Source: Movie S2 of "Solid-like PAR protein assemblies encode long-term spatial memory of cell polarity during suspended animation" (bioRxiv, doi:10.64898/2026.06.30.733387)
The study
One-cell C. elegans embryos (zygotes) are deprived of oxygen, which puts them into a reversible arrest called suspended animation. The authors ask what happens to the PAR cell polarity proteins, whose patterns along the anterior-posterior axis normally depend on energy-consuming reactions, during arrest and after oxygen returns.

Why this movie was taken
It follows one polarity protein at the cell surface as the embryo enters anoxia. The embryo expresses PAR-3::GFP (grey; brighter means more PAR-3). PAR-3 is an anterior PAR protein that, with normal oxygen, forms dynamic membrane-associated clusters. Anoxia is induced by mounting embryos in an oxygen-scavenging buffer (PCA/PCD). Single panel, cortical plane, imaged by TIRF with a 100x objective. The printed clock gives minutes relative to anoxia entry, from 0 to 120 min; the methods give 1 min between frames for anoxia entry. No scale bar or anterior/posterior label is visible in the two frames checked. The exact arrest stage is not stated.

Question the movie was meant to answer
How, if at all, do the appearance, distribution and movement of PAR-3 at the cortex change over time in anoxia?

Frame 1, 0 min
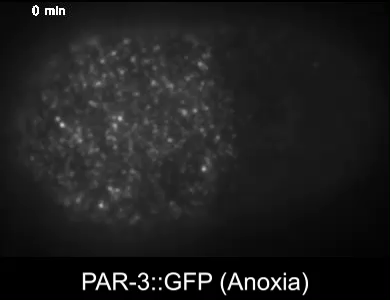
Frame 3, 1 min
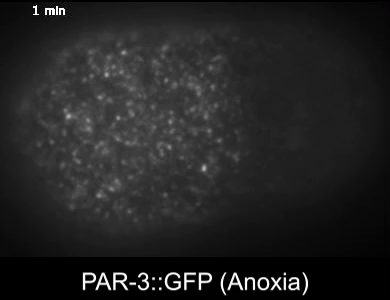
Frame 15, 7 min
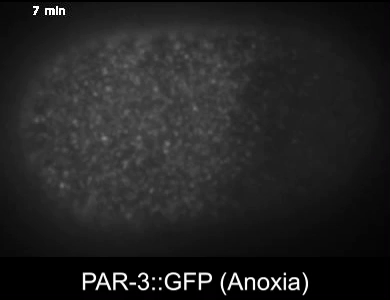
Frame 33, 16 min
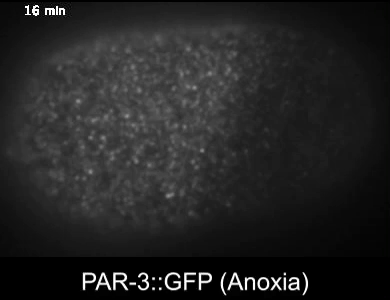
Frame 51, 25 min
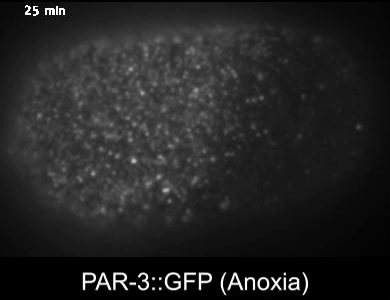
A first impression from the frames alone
PAR-3 domain keeps its edge while large clusters are gone and spots are still mobile. Seen: between about 3 and 10 min the bright clusters fade to a fine carpet whose spots cannot be matched between time points, yet the signal still ends near mid-cell and the far posterior stays almost empty. Inference: neither large clusters nor immobility can hold the pattern in this window. Residual kinase exclusion, self-reinforcing membrane recruitment, or slow lateral diffusion with little unbinding must bridge it. The final lock would then preserve a pattern that something else maintained first.

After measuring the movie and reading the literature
Polarity survives while PAR-3 clusters briefly shrink
In one worm embryo the bright PAR-3 spots shrink and reshuffle in the first minutes without oxygen, yet PAR-3 stays in the front half; the source paper already argues that feedback among the front polarity proteins holds the pattern until the spots lock in place.

The tests that would settle the mechanism (off-rates, ATP and acute kinase inhibition at 3-10 min) cannot be run here, and the strong cluster fade is seen in only 1 of 3 control embryos.

In this embryo cluster contrast drops by 40% over six minutes and bright spots go from 76 to 43, then recover and overshoot. Mean anterior signal is steady and spot width does not grow, so PAR-3 is redistributed, not bleached or defocused. S4 wild type shows a mild dip and S3 almost none.

PAR-3 nevertheless stays anterior in 3 of 3 controls. Here the edge stays within a few pixels for 12 min, but softens in the first minute, from 19 to 27 px, and then holds near 30 px. Two other measures show more softening and one shows none. A 3-5 um blur is excluded, 1-2 um is not. In S4 wild type the edge moves posteriorly by about 40 px in five minutes while staying equally sharp. 'Keeps its edge' is thus true of sharpness, less so of position.

Spots are mobile, but one-minute correlation (0.38-0.48, null about 0.2) is above chance and higher than at minute 0-1. The first reader's three-minute sampling exaggerated this.

Is an active bridge needed? At the paper's cluster diffusivity the edge would blur by about 2 um in seven minutes, below what this movie resolves, so slow diffusion alone is not refuted by the edge. What argues for feedback is genetics: in 1 of 1 cdc-42(RNAi) embryo posterior spots rise from 1 to 82 within ten minutes, against 6 at most in wild type, and the paper's late-arresting aPAR(RNAi) embryos behave likewise, while early ones mostly do not. Posterior kinases may still be active, since PAR-2 is asymmetric for 25 min in S1, but are dispensable at 2-4 h.

The paper makes this argument itself: aPAR feedback is essential once clusters are being dissolved, and its model puts spatial feedback at anoxia entry before the lock. PMC11383301 gives the same mechanism in normal zygotes. Left over is a transient dip that the passages and figures examined do not describe. Mitotic, PLK-1-driven dispersal before arrest would explain it, but that is inference: stage and ATP are unknown. It is a small, ordinary addition.

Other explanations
1. Slow diffusion plus slow unbinding, no active bridge: 0.15. The paper's cluster diffusivity at t0, about 0.005 um2/s (Fig 3B), predicts about 2 um blur in 7 min, which this movie cannot exclude; about 0.027 (single molecule) predicts 4.8 um, which the 25-75% width excludes. Against it as the sole cause: normoxic clusters exchange in about 31 s, and the cdc-42(RNAi) embryo fails by new posterior spots. No diffusivity point at 3-10 min was found in the figures viewed, so the reader's own refutation test stays open.
2. Residual posterior kinase exclusion as the necessary factor: 0.1. It may be active (PAR-2 still asymmetric), but PAR-3 is asymmetric in par-2(RNAi) at 4 h (n=11) and in PAR-3 S950A, lgl-1 mutant, chin-1(RNAi) at 2 h (n=11) (Fig 1I-J). These are end points.
3. Focus, drift or display artefact for the fade: below 0.05. The first-minute edge softening may well be partly this.
4. Large clusters fade but small oligomers persist and hold the pattern: compatible with the main reading; TIRF stills cannot show that oligomers are gone.

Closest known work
PMC11383301 (passages opened), nearest: in normoxic par-1 mutant and control zygotes PAR-3 oligomer size and density decline to about 50% in maintenance phase while asymmetry persists (shown in par-1 mutants) despite rapid subunit exchange (k_diss half-time 8.66 s), through binding avidity plus recruitment feedback needing CDC-42, PAR-6 and PKC-3; cdc-42(RNAi) raises posterior PAR-3. Same: shrinking clusters, kept asymmetry, same feedback. Differs: no anoxia. Left as new: only that a similar dip can be seen in one embryo at anoxia entry.
PMC5563072 (passages opened): PAR-3 still polarises with PKC-3 inhibited but weaker and less asymmetric in maintenance; PAR-3 lost through mitosis in pkc-3(RNAi). Normoxia.
PMC1343549, PMC6584329, PMC7859328 (abstracts only): anoxia arrest stages; PAR activation timing; PLK-1 in polarity.

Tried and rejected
Whole-ROI correlation agrees with block correlation. An erf fit with a sloping plateau was degenerate and dropped. An erf fit with a fixed window hit its bound at some late times (25, 40, 60 and 120 min) and is kept only as contrary evidence. My earlier wording that the S4 comparison was decisive is withdrawn: S4 wild type has little fade and a moving edge. Two literature searches found nothing closer.

